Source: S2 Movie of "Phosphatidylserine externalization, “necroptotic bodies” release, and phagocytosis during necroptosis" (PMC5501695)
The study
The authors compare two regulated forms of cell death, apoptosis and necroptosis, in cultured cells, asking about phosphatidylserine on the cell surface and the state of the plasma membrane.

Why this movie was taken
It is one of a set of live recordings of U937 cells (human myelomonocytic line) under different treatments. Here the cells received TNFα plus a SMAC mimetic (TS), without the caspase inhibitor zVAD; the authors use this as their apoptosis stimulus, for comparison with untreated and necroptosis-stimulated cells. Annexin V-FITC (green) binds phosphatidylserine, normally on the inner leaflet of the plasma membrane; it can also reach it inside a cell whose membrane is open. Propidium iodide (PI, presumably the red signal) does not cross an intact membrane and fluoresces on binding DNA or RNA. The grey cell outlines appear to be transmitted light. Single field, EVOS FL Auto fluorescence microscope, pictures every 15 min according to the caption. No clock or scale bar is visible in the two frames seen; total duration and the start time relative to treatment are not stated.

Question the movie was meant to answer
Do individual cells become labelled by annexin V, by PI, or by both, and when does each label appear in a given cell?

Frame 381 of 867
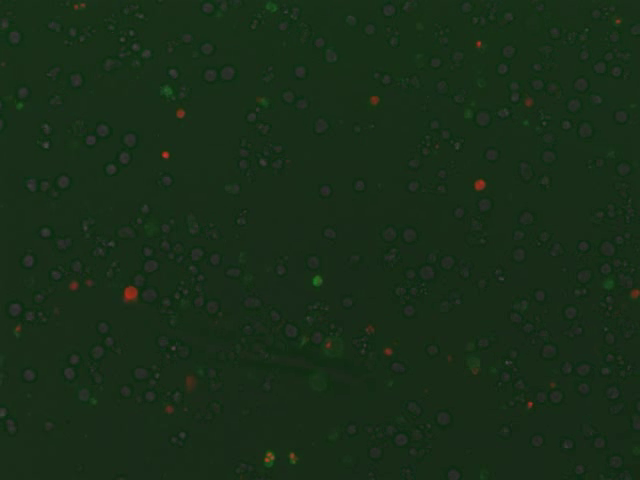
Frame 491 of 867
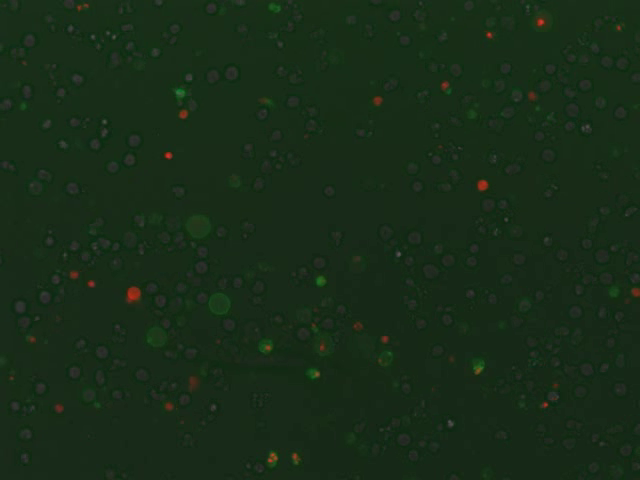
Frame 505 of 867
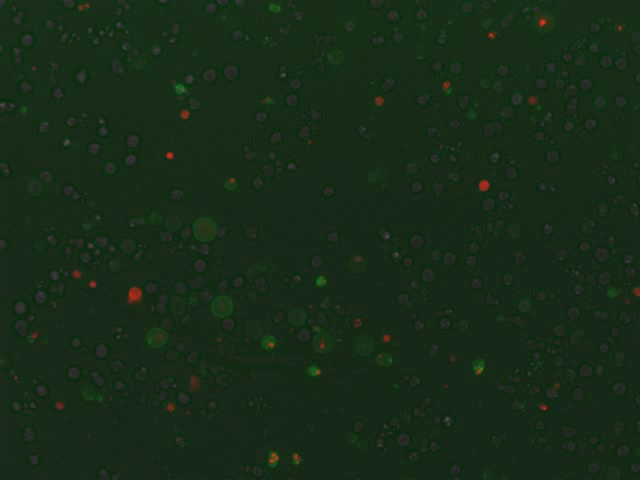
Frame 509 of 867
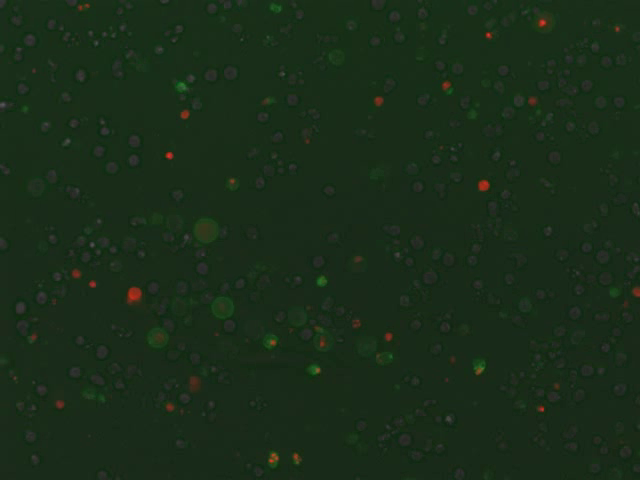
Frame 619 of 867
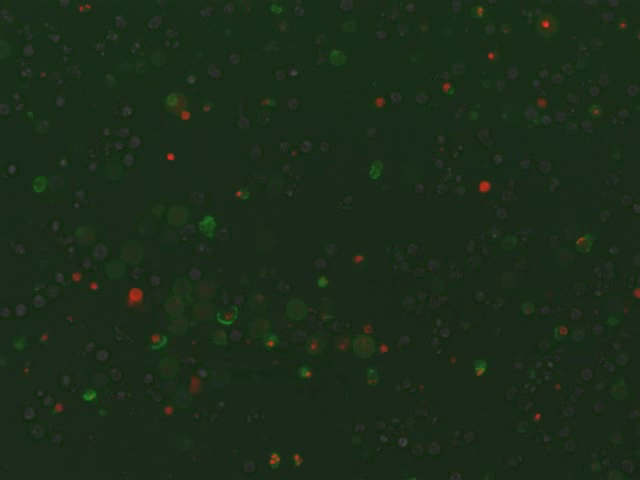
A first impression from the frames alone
A cell that had already fragmented appears to round up again, balloon and then collapse. Seen: a knobbly clump of fragments becomes a smooth disc about twice as wide as an intact cell, gains annexin V, then diffuse PI, and crumples between neighbouring pictures. Established: apoptotic blebbing needs ATP and actomyosin tension, and uncleared apoptotic cells become secondarily necrotic. Inference: the blebs were probably still joined by continuous membrane, so when contraction or ATP failed the cell took up water and reabsorbed them. Apoptotic fragmentation may then be partly reversible in shape, and one ballooned corpse may not be an unfragmented cell. Only one case forms clearly in place, and an overlapping cell rising into focus is an alternative.

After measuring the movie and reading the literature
Some fragmenting apoptotic cells round up and balloon
In one movie of human U937 cells dying by apoptosis, at least 4 of 14 swollen corpses traced back came from cells that had looked broken into pieces, gathered into one ball and then ballooned; one of these was also seen to collapse and lose most of its propidium iodide signal.

What was not tested comes first. Nothing here shows that the pieces of a dying cell stayed joined by membrane, or what made them gather; that needs photobleaching, ATP or ROCK manipulation and a membrane dye. What follows is shape and label timing at about 10 pixels per cell.

The reported cell is real. Whole at frame 231, it blebs from 241 and alternates between compact and lobed shapes for about 25 pictures. At 371 a clump of three or four pieces is faintly annexin V-positive; by 381 it is one teardrop, by 395 a knobbly round body, by 441 nearly smooth. It compacts slightly, then grows from 12 to 27 pixels wide, against about 10.4 for intact cells. Red enters between 481 and 525. At 529 it is crumpled, with 98% of its green and 14% of its red, most simply by rupture.

It is not alone, but not the rule. Of 14 discs traced back in this movie, 4 clearly passed from pieces to ball to disc and 1 less certainly; 9 did not show it. One further cell re-rounded without ballooning. One of 8 discs with zVAD and nec-1s repeats it, and 0 of 9 in the necroptosis movie. There is no population-wide return of round cells, and the share of fragmenting cells that does this is unknown.

The best explanation is secondary necrosis of cells whose lobes were still connected. Gradual change and persisting granules argue against a second cell rising into focus for the upper disc; some other discs remain ambiguous. Re-fusion of separate bodies is not excluded. 'Partly reversible' applies to shape only.

Large PI loss at collapse is not general: 86%, about 71% and about 37% in three discs, two of which keep a red spot.

The paper's passages I read do not describe this sequence, but Fig 1F is a rotated crop of this movie and marks these discs as annexin V-positive examples. Its left 4.5 h arrow seems to mark a different disc. Its labels imply about 3 minutes per picture, not 15. Fig 2 was viewed; Figs 3-6 and the S figures were not.

The nearest paper opened is PMC5216131, where gasdermin E-positive macrophages bleb and then balloon. What may be new is the gathering of separate-looking pieces first, within a limited search.

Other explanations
1. A separate whole cell drifts over or rises into focus. For: discs (153,336) and (366,342) appear blurred and stay ambiguous; a second cell lies beside (222,306) as its disc appears. Against for the upper disc: a body at every picture, lobed to teardrop to round, granules kept. About 12%.
2. Truly separate apoptotic bodies fuse again. Not excluded; no fusion event is resolved. About 8%.
3. One large piece swells alone beside the rest. Partly true of (36,187), where satellites stay outside; not of the upper disc, where the clump is replaced by one body. About 7%.
4. Compression, focus or display artefact. Blocky keyframes exist, but the sequence spans dozens of real pictures while neighbours keep their size. About 3%.
5. Necroptosis within TS wells makes some discs. Possible for those without a seen fragmented stage; the TSZ route looked different (0 of 9 with fragments), and one fragment-derived disc occurs with nec1s.

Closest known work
Nearest opened: PMC5216131 (opened, matched passages). DFNA5/GSDME-positive macrophages given etoposide bleb and then balloon in secondary necrosis; without DFNA5 they disassemble into bodies. Same: blebbing then ballooning in caspase-driven death, by time-lapse. Left as new: separate-looking pieces gathering into one ball before ballooning, in U937 under TNF plus Smac mimetic, with annexin V and PI timing. Its movies were not viewed and may show the same.
PMC12697764 (opened, matched passages): HeLa time-lapse with annexin V and SYTOX; shrinkage and blebbing, then secondary necrosis without need of GSDME; re-rounding not mentioned in passages read.
PMC6288192 (opened, matched passages): GSDME loss does not change disassembly in Jurkat or THP-1; dynamic blebbing over 4 h; no re-rounding in passages read.
PMC12401683 (opened, my words gave no match; abstract excerpt): NINJ1 on apoptotic bodies and lysis.
PMC4979437 (not opened, abstract excerpt): cancer stem cells form spheres after apoptosis by the blebbishield programme, versus secondary necrosis; the nearest lead for reassembly.
PMC4649531 (not opened, abstract excerpt): caspase-dependent necrosis releases nucleosomes; a possible basis for PI loss.

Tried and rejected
Measurements against or limiting the reading: 9 of 14 discs do not show the route. Round bodies fall 237 to 18 in TS with no rebound, disc-like objects rise 0 to 19 and fall to 8 (crude, no tracking). Loss of PI on collapse is not uniform: red falls 86% in the upper disc, about 71% in the lower (3088 to 896, frames 561-565) and about 37% in the left one (6696 to 4244, frames 615-619), and the last two keep a visible red spot. So my earlier caution that burst cells look annexin V single-positive holds for 1 of 3 and is dropped as a general claim. Annexin V timing also varies: faint already on the clump in the upper disc, later in (36,187).
A second cell rising into focus was rejected for the upper disc only. The first TSZ backtrack used wrong coordinates, redone in a check. One count script gave no output. No blind scoring was done.

